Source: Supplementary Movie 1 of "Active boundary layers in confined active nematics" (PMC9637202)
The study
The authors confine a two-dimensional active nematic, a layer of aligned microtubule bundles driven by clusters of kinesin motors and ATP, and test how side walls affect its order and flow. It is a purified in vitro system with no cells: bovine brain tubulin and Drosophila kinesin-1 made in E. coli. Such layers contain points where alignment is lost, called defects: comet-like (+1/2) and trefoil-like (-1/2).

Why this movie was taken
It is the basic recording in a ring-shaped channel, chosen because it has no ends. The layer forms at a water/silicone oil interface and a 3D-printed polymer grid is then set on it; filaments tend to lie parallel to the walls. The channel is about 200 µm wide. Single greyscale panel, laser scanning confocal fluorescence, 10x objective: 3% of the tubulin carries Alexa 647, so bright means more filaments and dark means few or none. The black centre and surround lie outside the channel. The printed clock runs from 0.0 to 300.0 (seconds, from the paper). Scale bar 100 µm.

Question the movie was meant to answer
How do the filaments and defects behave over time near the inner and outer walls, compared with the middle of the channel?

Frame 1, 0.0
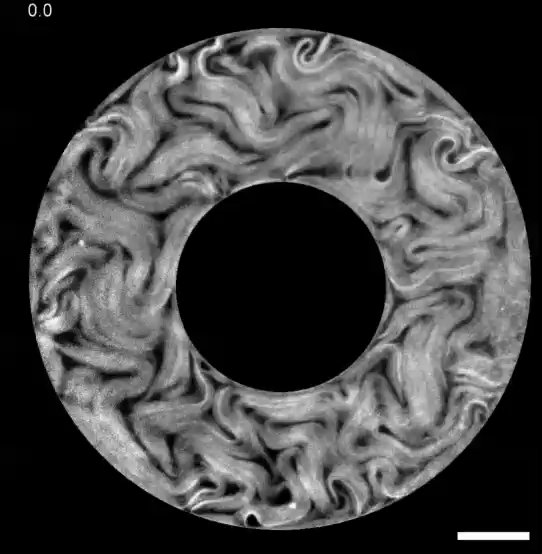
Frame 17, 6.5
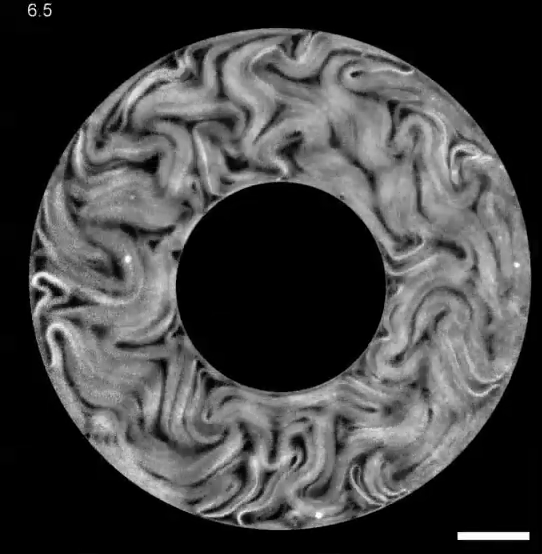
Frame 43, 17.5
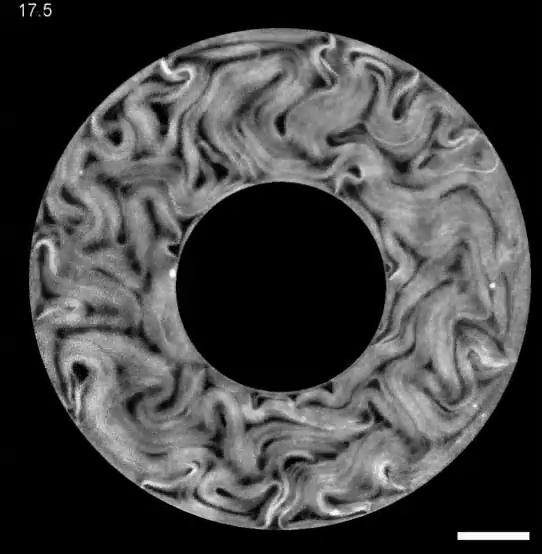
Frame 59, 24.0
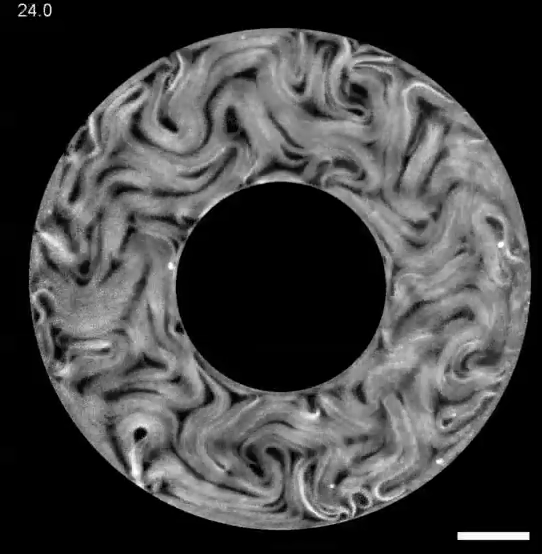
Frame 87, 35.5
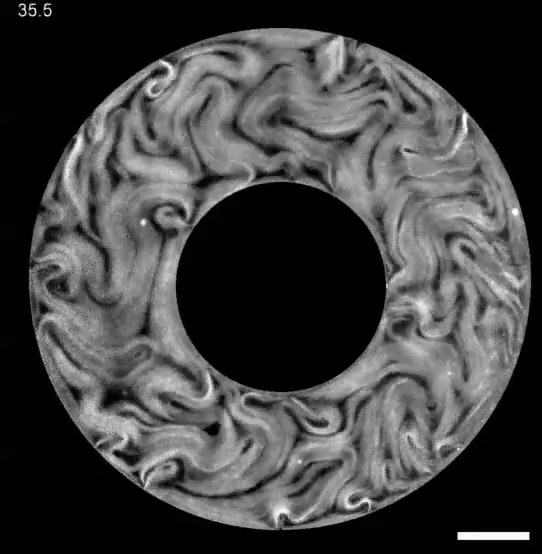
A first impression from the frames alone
Net circulation fades and reverses while turbulence continues. Seen and measured in the notes: mid-channel material circulates counterclockwise at about 5 µm/s until about 125 s, hardly moves on average until about 175 s, then drifts clockwise at about 2 µm/s, with no visible change in folding speed. Inference: fixed symmetric walls do not choose a direction, so a slow collective mode of the turbulent layer, or flow in the surrounding water or oil, could produce it. A reversal without loss of turbulence is not explained by the background.

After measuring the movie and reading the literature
Turbulent ring layer's net rotation switches direction
In the one ring filmed, a chaotic layer of motor-driven filaments also drifted around the ring as a whole, first counterclockwise for about two minutes and later clockwise, and a matching herringbone tilt of the filaments reversed with it while the chaotic folding kept the same speed.

What could not be tested comes first. Only one ring was filmed, once, for 300 s, with no tracers outside the layer. The reversal is seen; its cause is not tested.

The motion holds in 1 of 1 ring. Using frame pairs 0.5 s apart, the mid-channel ring average is +5.1 µm/s (counterclockwise) for 0-125 s, +0.3 for 125-175 s and -2.4 for 175-275 s. Whole-ring angular correlation agrees in every clear phase; sparse bright spots agree in sign there but scatter in size. Walls stand still, mean translation is near zero, and imposed rotations are recovered. Radial rms speed stays at 8.1-8.2 µm/s. Two corrections: the first phase swings between about 3 and 7 µm/s and ends abruptly after a peak near 112 s rather than fading, and counterclockwise flow returns at 275-300 s.

The whole channel moves: 12 of 12 sectors counterclockwise in the first phase, 11 of 12 clockwise later. Width-averaged flux is dominated by its ring mean, about a hundred times the power of any other low mode, as expected of an incompressible layer between impermeable walls. Its correlation falls to about 0.45 within 10 s and stays near 0.3-0.5 to 70 s, while local flow is forgotten in 5-10 s; the record is too short for a reversal time.

The filaments carry a matching signature: averaged round the ring they form a herringbone, opposite in the inner and outer halves, that disappears at the stall and inverts, more weakly, on reversal. Tilt and flow correlate at 0.90, and about 0.8 without slow trends. In an extensile active nematic such tilt drives flow this way and shear sustains it, so I read the reversal as slow wandering of that mode (about 0.7). Against this, passive shear would tilt filaments the same way, flow leads tilt slightly, the slow and fast slopes differ (about 40 and 26), and three of four discs in movie 5 show little lasting circulation. An external vortex acting on this ring remains possible (about 0.2).

The paper uses this movie for kymographs within 28 µm of the wall; I found no net circulation in the text, Figs 1, 4, 5 and 6 or the supplement text. Nearest opened work has antisymmetric tilt in laminar channels, net flow before turbulence and vortex reversal in bacterial wells. Reversal inside a turbulent microtubule ring was not found in seven searches, which missed known leads. Next: longer films of several rings in one grid, with tracer beads.

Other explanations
1. External flow in water or oil that turns round (about 0.2). For: the slow-fast slope mismatch and the intercepts leave room for it; the fluids above and below are not imaged. Against: a uniform stream moves opposite sides oppositely and gives no net circulation, whereas 12 of 12, then 11 of 12 sectors agree, so it would need a vortex acting on this ring. Fast fluctuations show the same tilt-flow coupling. Untested: neighbouring rings, beads.

2. Finite-sample fluctuation with no special mode. Mid-channel modes 1-6 averaged over the same epochs spread by about 0.4 µm/s, so +5.1 and -2.4 are about 12 and 6 times that. Not a perfect null: incompressibility restricts modes 1 and up but not mode 0. A zero-mean slow process whose sign persists about 100 s is fully compatible and is in effect the preferred reading; two or three slow epochs cannot establish stationarity or a reversal time.

3. Stage drift, frame-rate or tracking artefact (below 0.02): excluded by still walls, near-zero translation, rotation controls and two other methods.

4. Ageing, ATP depletion or bleaching: fluctuation speed is constant; brightness falls 120 to 93 but has no handedness. Below 0.03.

5. Wall defects dragging the layer: dark-spot drift is inconsistent in sign at the outer wall. At the inner wall it is mostly CCW early and weakly CW in 200-275 s, but also +3.9 µm/s in 125-150 s when mid-channel flow is near zero. Not excluded; about 0.05.

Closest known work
Nearest opened: PMC12602681 (passages), active nematic channel theory; the fastest-growing director distortion is antisymmetric about the middle. Same tilt symmetry. Differs: laminar, field-driven.
PMC5440851 (one passage): simulated channels; unidirectional spontaneous flow, then oscillation, vortex lattice, turbulence as activity rises. Same: symmetry breaking gives net flow. Differs: net flow precedes turbulence; no reversal in the passage read.
PMC11929451 (passages): bacterial wells; vortex reversal precedes turbulence. Same: reversing rotation under confinement. Differs: periodic, swimmers, wells, needs an advection term. It cites microtubule work in channels, rings and wells that I did not open.
PMC8452819 (passages): simulated trapped microtubules circle one way, with little change in angular momentum. Differs: no reversal.
Left as new: a reversing ring-wide flux with matching tilt reversal inside full turbulence, in one ring.
Leads from memory, not opened: earlier channel/annulus work of the same group, circular confinement by Opathalage and co-workers, 3D microtubule gels in rings.

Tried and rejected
Stage drift and rotation; PIV bias (found for 1 s pairs, so restricted to 0.5 s pairs); link between |circulation| and turbulent speed (r = 0.26 and -0.11); a clear period (strongest lines 33 and 60 s, each under 15% of power); wall-defect drift as driver (inconsistent); common flow across the 4 discs of movie 5 (no correlation).

